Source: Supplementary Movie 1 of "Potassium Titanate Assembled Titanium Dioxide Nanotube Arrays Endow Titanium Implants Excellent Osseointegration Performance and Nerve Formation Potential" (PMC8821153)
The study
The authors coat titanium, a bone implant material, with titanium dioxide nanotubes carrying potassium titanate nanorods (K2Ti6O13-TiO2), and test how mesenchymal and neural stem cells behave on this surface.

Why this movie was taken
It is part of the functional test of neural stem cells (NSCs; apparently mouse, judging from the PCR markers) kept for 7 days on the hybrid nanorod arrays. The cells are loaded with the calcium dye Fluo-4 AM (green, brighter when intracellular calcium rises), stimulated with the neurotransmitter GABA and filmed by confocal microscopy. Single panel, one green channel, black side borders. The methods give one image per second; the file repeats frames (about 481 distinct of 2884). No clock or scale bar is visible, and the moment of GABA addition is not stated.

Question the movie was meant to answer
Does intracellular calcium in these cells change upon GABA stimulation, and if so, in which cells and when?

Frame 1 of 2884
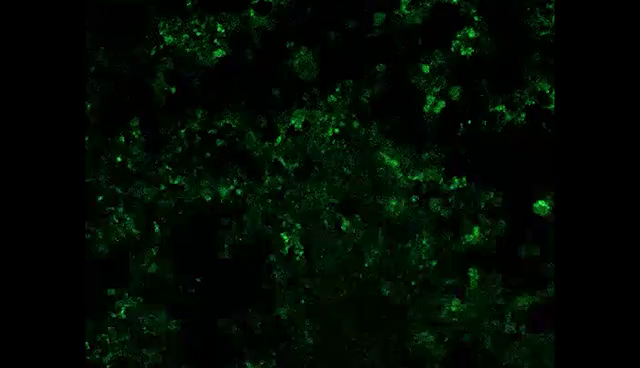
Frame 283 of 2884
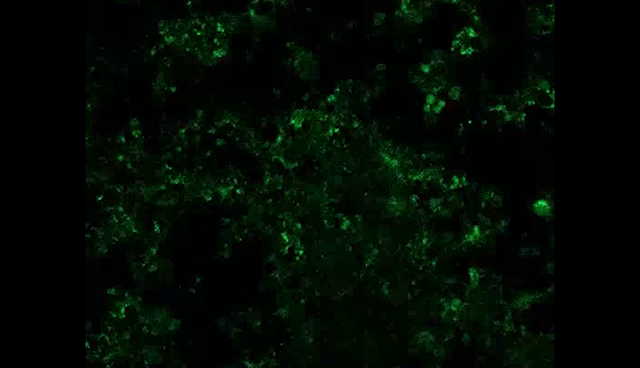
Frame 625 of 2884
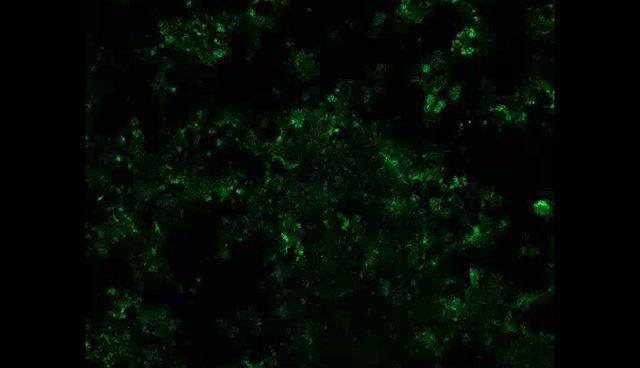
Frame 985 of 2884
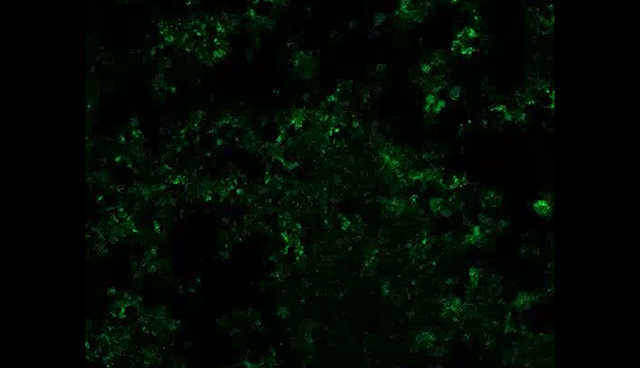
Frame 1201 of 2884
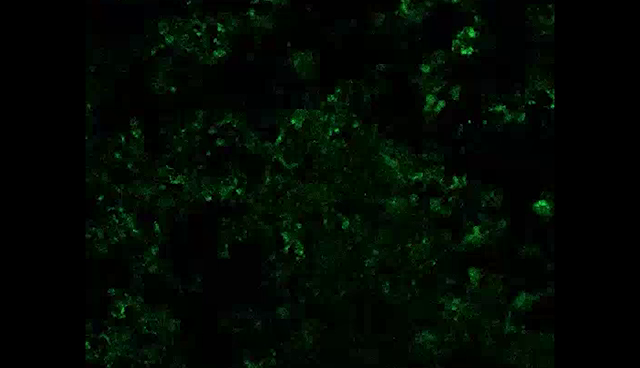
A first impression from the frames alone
The nanorod movie and the plastic-control movie appear to show the same cells. The earlier notes state that the file labelled as control shows the same field and the same events at the same times. That cannot be verified from these sheets, but if right it removes any surface comparison and leaves the substrate of this culture unknown. It may be an upload or labelling error. It matters more for interpretation than any single cell here.

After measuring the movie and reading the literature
Treated and control calcium movies are one recording
The movie of stem cells on the new implant surface and the movie presented as its plain-plastic control show the same cells flickering at the same moments, one slightly shrunk, so the two deposited movies cannot show any effect of the surface.

The calcium experiment asks whether neural stem cells on potassium titanate nanorods respond to GABA while cells on plastic do not. The paper says they do (movie S1) and that no calcium sparks were seen in the control (movie S2). That contrast needs two cultures. The deposited files show one.

The files look different to a naive test: no frame is byte-identical and the unscaled correlation is about 0.6. The reason is size: Video2 is the same picture shrunk to 97.3%. With that undone, the average images correlate at 0.9975, against 0.07 for a mirrored control. All 577 decoded frame pairs exceed 0.95. Using only rapid fluctuations, all 577 Video1 frames match the Video2 frame of the same number best. All 180 tiles and all 256 bright spots match their own counterparts, while different spots are unrelated (median 0.015). Look-alike cultures, or one dish filmed twice, could not share frame-specific noise. Block edges scale with the picture, which suggests, by inference, that both files come from one already compressed video.

The spot plotted in Figure 7C is in both movies. Its insets show the same neighbours (by eye), and the printed curve, read by hand, fits that spot with r=0.759 in Video1 and 0.754 in Video2 at zero offset; 60 other spots reach at most 0.056 on that clock. So the cell reported as responding on nanorods also flickers in the file labelled as showing no sparks: 34 of 38 threshold crossings fall on the same kept frame, three are within five file frames and one is missed.

Some measurements limit what else can be said. The figure covers about the first third of the file, if the 4.8-frame clock is right; the background's six frames per image does not fit. The plotted spot wanders by up to 8 pixels, and following its local maximum weakens the figure fit to 0.536. Part of the 'sparks' may be movement through a fixed box. GABA timing is not stated, so a link to the stimulus is untested.

The first reader's observation is confirmed and the interpretation holds for these two movies: they allow no surface comparison. The substrate cannot be read from pixels. Figure 7C suggests the recording was used as the nanorod one, so the control movie is probably what is missing; that, like a mix-up as the cause, is inference. Intent is untested. Other results in the paper are not touched by this. A corrected duplicate of a control video is already known elsewhere; I found no correction for this paper. Original acquisition files would settle it. It is a record error, not new biology.

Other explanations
1) Two different cultures that look alike: <0.001; they could not share frame-specific fluctuations in 577 of 577 frames. 2) One dish filmed twice, or before and after GABA: <0.005; same evidence over the whole file. 3) The tool served one file twice: <0.01; scale, margins and encoding differ. 4) Only part of the field or time is shared: <0.005; 180 of 180 tiles and 577 of 577 frames match. 5) The recording is really the plastic control and the nanorod movie is missing: 0.15-0.2; Figure 7C speaks against it only if its own label is right. 6) Deliberate reuse: untested; a rescaled copy shows a separate rendering but does not tell error from intent.

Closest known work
Nearest: PMC9341042 (opened), a correction stating that supplementary video 9 was duplicated as video 10, the saline control, by mistake. Same: an experimental movie stands in for its control. Differs: another study, mouse behaviour, already corrected. PMC4941872 (passages opened): 3.8% of 20,621 papers had inappropriate image duplication; category I is identical panels standing for different conditions, most likely honest error; screened still figures. PMC8821153 (source, opened) asserts the opposite. No corrigendum to the source came up in searches, which does not prove none exists. Left as new: only this particular instance, and that the Figure 7C cell flickers in the control file.

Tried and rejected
Byte and unscaled pixel comparison: no match (0 of 577; r about 0.6). One run printed nothing (pictures only) and was split. An ill-conditioned intensity fit (slope 0.503) was redone in double precision (1.019). The stated 6 file frames per image does not fit Figure 7C (r about 0.29); 4.8 does. A 24-kept-frame rhythm in frame-to-frame change (r 0.38, against -0.23 at 6) agrees with 4.8, but video encoding could also cause it. Against a simple calcium reading of the flicker: using the local maximum in place of a fixed box lowers the Figure 7C fit to 0.536, and that maximum stays high in 99-100% of frames after 400 s while the fixed box does not; the bright spot wanders (SD 2.0 and 1.2 px, range 8 and 7 px). Four comparison spots had SD up to 0.99 px; three had ranges of 0-2 px and one 5 px. Some of the curve may be movement through a fixed box; cell or debris is unresolved.

